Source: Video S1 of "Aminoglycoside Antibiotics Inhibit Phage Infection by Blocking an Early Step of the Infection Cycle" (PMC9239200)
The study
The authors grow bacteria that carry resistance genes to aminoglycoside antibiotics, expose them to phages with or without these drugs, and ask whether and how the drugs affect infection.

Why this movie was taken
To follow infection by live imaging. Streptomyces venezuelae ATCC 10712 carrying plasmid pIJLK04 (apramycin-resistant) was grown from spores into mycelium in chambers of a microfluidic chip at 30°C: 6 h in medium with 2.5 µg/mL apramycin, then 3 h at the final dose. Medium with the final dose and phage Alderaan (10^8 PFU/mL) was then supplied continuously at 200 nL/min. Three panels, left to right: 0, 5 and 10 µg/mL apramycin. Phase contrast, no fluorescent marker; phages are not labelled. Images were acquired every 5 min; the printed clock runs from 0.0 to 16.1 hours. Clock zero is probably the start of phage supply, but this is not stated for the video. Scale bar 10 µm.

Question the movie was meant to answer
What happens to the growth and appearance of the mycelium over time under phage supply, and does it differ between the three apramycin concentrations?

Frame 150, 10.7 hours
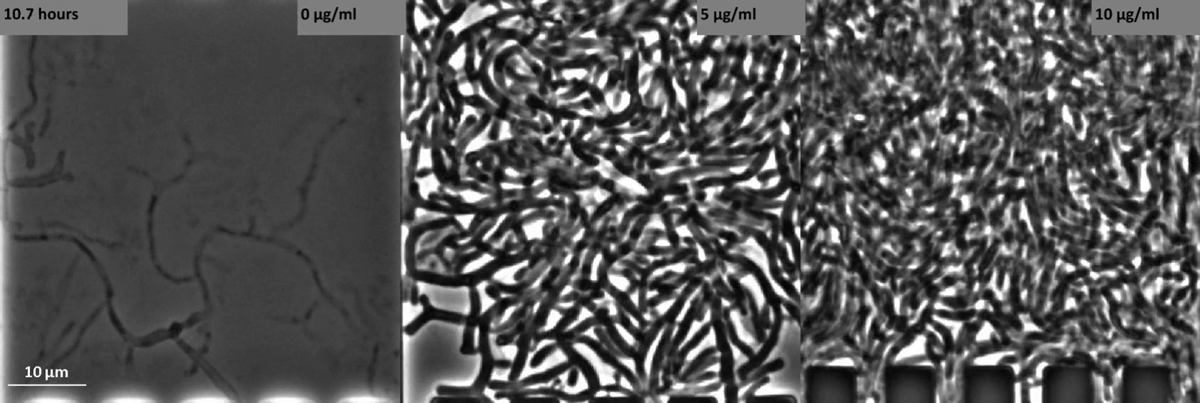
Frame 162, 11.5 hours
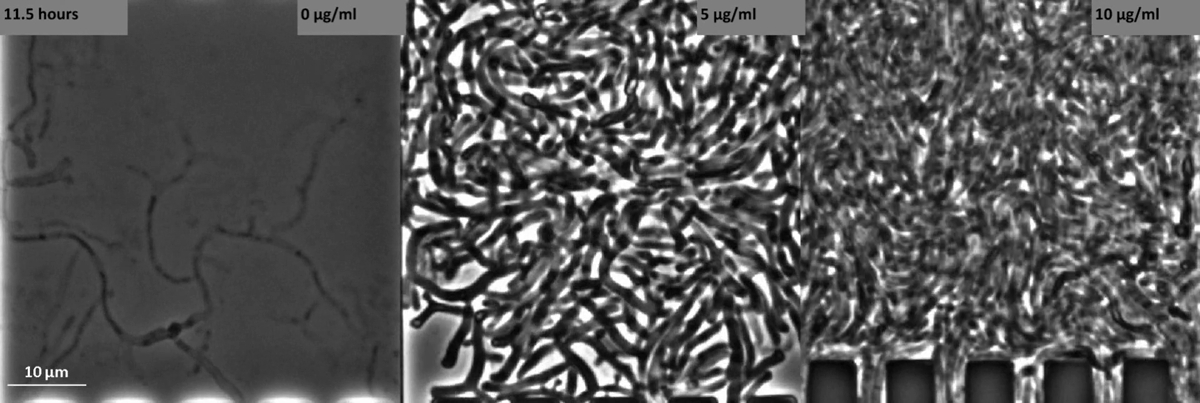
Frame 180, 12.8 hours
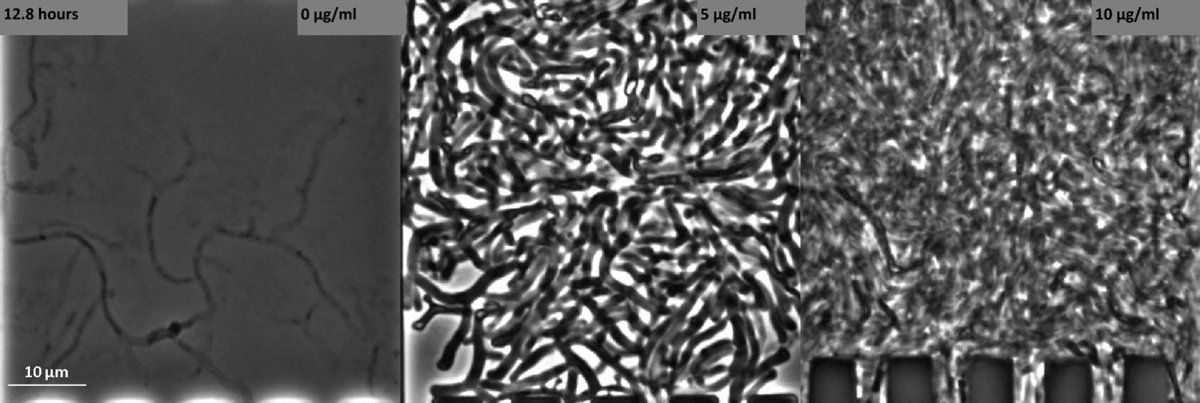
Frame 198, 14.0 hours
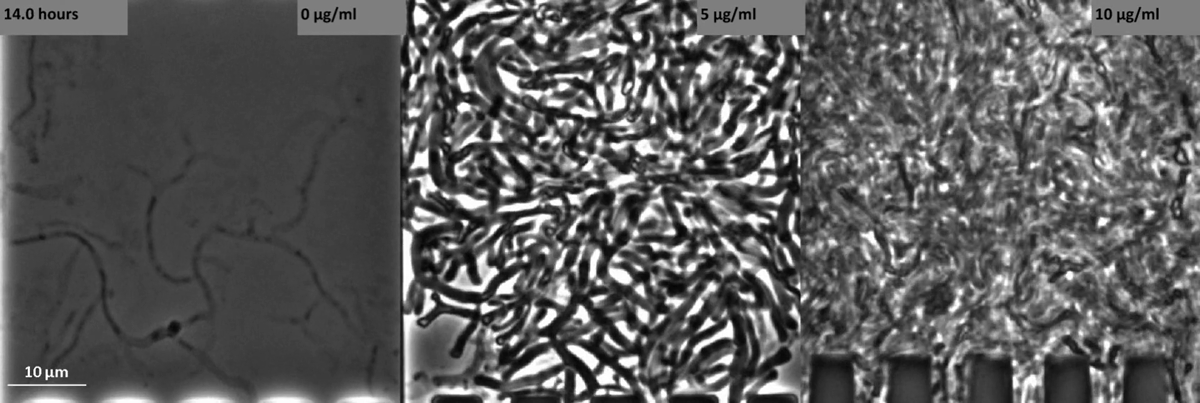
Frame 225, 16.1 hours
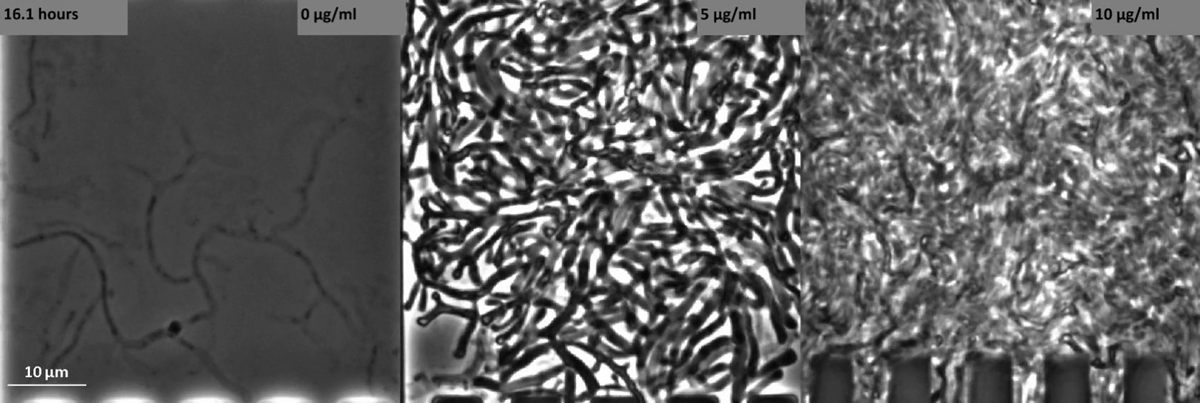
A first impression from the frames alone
The 10 µg/mL mat loses dark contrast late, which could hide wholesale emptying. Seen: from about 13 h the mat becomes hazier and brighter, with fewer solid dark hyphae and more thin wavy lines. The pillars stay visible. Notes favour layering. Inference: thickness and focus can explain this, but so can delayed lysis, autolysis or developmental change spread through the mat. It is the largest unresolved threat to the protection reading.

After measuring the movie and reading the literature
Late haze in the drug-protected bacterial mat
The bacterial mat given the higher drug dose does lose its dark look, but most of the loss comes hours earlier than reported, while threads are still moving and piling up; a smaller later brightening has no proven cause, and the mat does not look like the wholesale bursting seen without the drug.

The decisive controls are missing: no phage-free chamber, no dead-cell stain, no depth sections, and one chamber per dose. What follows is about this chamber only.

The mat at 10 ug/mL apramycin does lose its solid dark hyphae, but earlier than reported and in two stages. Very dark pixels peak near 8 h (0.178) and are down to 0.011 by about 12 h. From 9 to 12 h contrast falls by more than 20% in 28 of 30 tiles, against 3 of 30 at 5 ug/mL, while hyphae are still moving. Average brightness is flat overall, though only 22 of 30 tiles stay within ten grey levels. Tiles crowded earlier lose their darkest pixels earlier (rho -0.61), and averaging two or three crowded fields gives similar numbers whereas blur does not. Piling up in depth is the likely cause, although averaging is a crude model and a multiplicative version failed.

From 12 to 16 h motion fades and texture holds, yet 27 of 30 tiles brighten by more than ten grey levels, against 10 of 30 at 5 ug/mL and none without drug. Lamp and display are excluded. Ageing hyphae losing density and a thickening or lifting mat are almost equally good explanations. For ageing: at 5 ug/mL one branch beside free space stops and shows hollow ends, and one hypha bursts at about 13 h beside a dark neighbour. Against it: four of five pillar edges soften, and brightening does not follow local crowding.

Wholesale phage lysis is unlikely but not excluded. A detector found 19 in-place emptying events without drug and none at 10 ug/mL, but few pixels there stay still and dark enough to score, and it missed one small early branch at 5 ug/mL. Stacked ghosts could mimic the image statistics. Independent bulk data help: growth at Apr10 is the same with or without phage to 20 h, phage DNA does not accumulate, and phage transcripts are almost absent. Those are not this chip.

The paper shows no Apr10 chip image and nothing late. Its Fig. 2b suggests phage arrived near clock 3 h. Compartment-limited lysis of phage-free S. venezuelae in chips is already published. The finding is a real, mostly ordinary imaging limit: after about 12 h this panel cannot certify living hyphae, but it does not overturn protection.

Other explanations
1. Thickening, roof lifting or focus change causes stage 2 (about 45%, nearly equal to ageing). FOR: four of five pillar edges soften and material overlies pillar tops; thick phase objects can brighten (established optics). AGAINST: fine texture constant, in-plane motion nearly gone, p4 edge unchanged. Both may act.

2. Wholesale delayed phage lysis (about 6%). FOR: dark bodies vanish; single hyphae do burst at 5 ug/mL: one at ~13 h and a short branch that looks emptied between frames 78 and 84 (~6 h; by eye only). AGAINST: in the 0 panel hyphal grey went 17 to ~63 and SD to ~6, while the 10 mat keeps SD 41-46; no clearing wave. An in-place abrupt-emptying detector finds 19 events at 0 ug/mL (positive control), 2 at 5 (the late burst at frame 189, and one at frame 81 that is hyphal movement) and 0 at 10. WEAK: only 645 px at 10 were dark and still enough to score at frame 171, the detector missed the early branch, and about 20 stacked ghosts could mimic mean 105 and SD 42. Bulk Apr10 cultures grow the same with or without phage to 20 h.

3. Sporulation (about 3%): no spore chains seen.

4. Lamp or display artefact (about 1%): stable background and two pillar cores.

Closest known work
Nearest: PMC5680176 (opened): phage-free wild-type S. venezuelae in GYM microfluidics shows occasional lysis confined to single compartments; abruptly shrunken cells in S. coelicolor. Same: local hyphal loss in chips without phage. Differs: no dense mat, phage or apramycin. Left as new: only the setting (continuous phage plus apramycin) and the two-stage timing of haze in one chamber.
PMC1249576 (opened): rounds of death with live and dead segments in one hypha, an early round also on GYM; other species, agar, dye-stained.
PMC10117723 (opened): same phage and host, transient resistance at plaques after 42-66 h; no apramycin protection.
PMC6727546 (opened passages): Streptomyces chip imaging in monolayers; no late multilayer test in the passages read.
PMC9981463 (search abstract only): wall-deficient escape from phage in Listeria; not tested here.

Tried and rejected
Illumination or display drift: stable background and two pillar cores. Uniform defocus for stage 1: too little fine texture. SD alone as proof against ghosts: about 20 stacked ghosts could mimic it. A hypha emptying beside an unchanged dark neighbour at 10 ug/mL: failed, both lines brightened. Zero abrupt emptying events at 10: kept only as weak evidence, since few still dark pixels remain; its frame-81 hit at 5 was movement. Stage-2 brightening tied to local crowding: no correlation. Distance-transform width: confounded by crowding. Pixelwise regression: dominated by residual motion and regression to the mean.

